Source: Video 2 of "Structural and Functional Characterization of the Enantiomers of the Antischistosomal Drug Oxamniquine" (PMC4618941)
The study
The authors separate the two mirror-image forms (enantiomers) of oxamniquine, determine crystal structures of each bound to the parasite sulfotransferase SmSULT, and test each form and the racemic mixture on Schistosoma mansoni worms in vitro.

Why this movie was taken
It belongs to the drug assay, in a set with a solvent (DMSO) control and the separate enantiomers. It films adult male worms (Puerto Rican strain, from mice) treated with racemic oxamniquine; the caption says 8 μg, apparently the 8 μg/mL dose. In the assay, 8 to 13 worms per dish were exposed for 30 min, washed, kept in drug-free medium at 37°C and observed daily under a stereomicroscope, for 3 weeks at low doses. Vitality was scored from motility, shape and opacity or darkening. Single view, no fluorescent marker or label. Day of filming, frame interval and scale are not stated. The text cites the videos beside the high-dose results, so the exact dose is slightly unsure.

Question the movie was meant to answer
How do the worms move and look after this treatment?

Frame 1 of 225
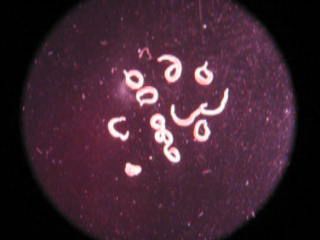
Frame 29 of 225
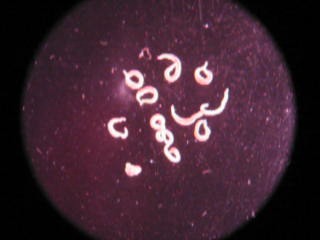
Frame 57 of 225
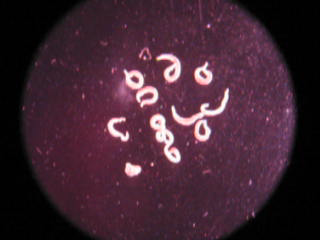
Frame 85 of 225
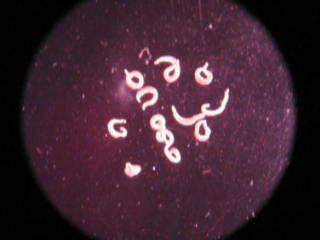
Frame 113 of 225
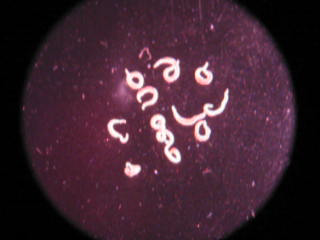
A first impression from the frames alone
One treated male repeats nearly the same bend-hold-release stroke at slowly lengthening intervals. Frames show four inward curls (in progress or complete at about 33-39, 85-90, 148-154 and 212-218). Each is a quick curl, a hold and a return to the same open C. The notes time the fastest phase near frames 31, 85, 144 and 206, so the gaps are 54, 59 and 62 frames. The worm is already opening at frame 1, which suggests an earlier stroke before filming and would fit the series (inference). Schistosome body muscle is known to be under cholinergic, serotonergic and peptidergic control. A stereotyped stroke at near-regular spacing in an otherwise quiet dish could be a residual motor pattern exposed when larger movements are lost, or repeated escape attempts. The lengthening gap could be slowing or chance, because there are only three intervals.

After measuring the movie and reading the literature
A drugged worm repeats one curling stroke
One of 19 separately measured blood flukes (5 of them in this drug-treated dish) curled one end of its body four times in almost exactly the same way, but four curls are too few to show that their even timing is more than luck or that the drug caused it.

Worms hurt by a drug are usually described by how much they move. In this clip of males given racemic oxamniquine, one worm stands out by how repeatably it moves. The limits come first: it is one worm and four strokes, and the evenness of the timing does not survive a fair test.

The C-shaped worm rests open, folds one end inward in about ten frames, holds for about eight and then opens. It does this four times, at frames 29, 84, 143 and 206, with gaps of 54, 59 and 63. A second measure and four thresholds agree. Closing waveforms correlate at 0.99 or better and held poses at 0.97-0.99. Opening is less exact, 0.92 or better, and the first stroke starts from a more open rest and releases more slowly. The file has no repeated frames, body area is stable, and neither debris nor neighbours move in step. The stroke is real and belongs to this worm.

Timing is another matter. For a worm named in advance, gaps this even would be unusual (P about 0.02-0.04). For the most even of about 11 worms in the dish, P is 0.24-0.34. Applying the same search to all 19 separable worms in four movies, three others also contain four evenly spaced events. Those are small or of unlike shape, so only 1 of 19 combines large, same-shaped and even strokes, and 0 of 14 outside this movie. Slowing rests on three rising gaps, which occur by chance one time in six.

I therefore keep the repeated stroke and leave rhythm as possible. The likeliest reading is a self-generated bend recurring after a rest in an impaired but living worm. Whether the drug exposed it is untested: four other measured worms in the dish do not show it, and only four DMSO worms could be measured in a short clip. A stuck end, ordinary male behaviour and chance timing remain open.

The paper gives only vitality classes, and its supplements add no movement timing. The nearest work I opened counts body movements in filmed adults and calls them random (PMC3542114). Repeated bends and coils are thus known; what remains new is the near-identical form of successive strokes in one treated male. Minutes of timed video of treated and control worms, chosen before viewing, would decide whether it is a rhythm.

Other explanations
1. Chance evenness of an ordinary recurring bend: about 0.5 for the timing. For: selection-corrected P 0.24-0.34, and even runs in 3 other worms; the S4 loop worm scored 0.81 by autocorrelation in its first 225 frames but opens unevenly over the full clip. Against: it does not account for the near-identical shape.
2. Ordinary male behaviour unrelated to the drug: about 0.35 as to cause. For: only 4 separable DMSO worms in a 228-frame clip, so a rare behaviour would be missed. Against: none of the 4 shows it.
3. Mechanical, an end held by the dish or debris and repeatedly freed: about 0.1-0.15. For: the body stays in place. Against: no tether visible and a smooth return; resolution is too low to exclude it.
4. Agonal twitch of a moribund worm: about 0.1. For: 8 of 25 worms at this dose ended moribund. Against: the strokes are large, not 'tiny movements'.
5. Artefact (looped file, vibration, segmentation): excluded.

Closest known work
Nearest opened: PMC3542114 (passages). Adult S. mansoni filmed for 1 min; 'gross random muscular movements' about 7.7 per min in DMSO controls, rising with forskolin, with coiling and body bends plotted by frame. Same: recurrent bends and coils, quantified from video. Differs: called random or irregular; no stroke-by-stroke shape comparison, no intervals, no oxamniquine. Left as new: the near-identical shape of four successive strokes in one treated male.
PMC3894222 (passages): serotonin receptor and motility; repeated shortening and elongation counted in larvae, adult activity totals; no single-worm stroke timing.
PMC6078403 (passages) and PMC8791529 (passages): neuromodulators and gene effects on motility; no interval analysis in what I read.
PMC13642640: matched only in its references.
PMC12818732 (opened): viability scoring from video; no match for periodic, rhythm, stereotyped, curl or oxamniquine.
Older muscle electrophysiology of male schistosomes is a recalled, untested lead.

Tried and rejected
First principal component was dominated by body creep; replaced by Rg. Joint regions diluted touching worms; replaced by single-worm regions. Autocorrelation was not specific (S4 loop worm 0.81). The interval-CV test was also not specific: 4 of 19 worms have a four-event run with CV at or below 0.09. The falling stroke height in the template trace is body creep and rotation; Rg depth stays 2.0-2.4 px. Coupling to neighbours or vibration was not found. Slowing is unproven. Which end curls is unresolved; two bumps on the other end may be suckers (inference).

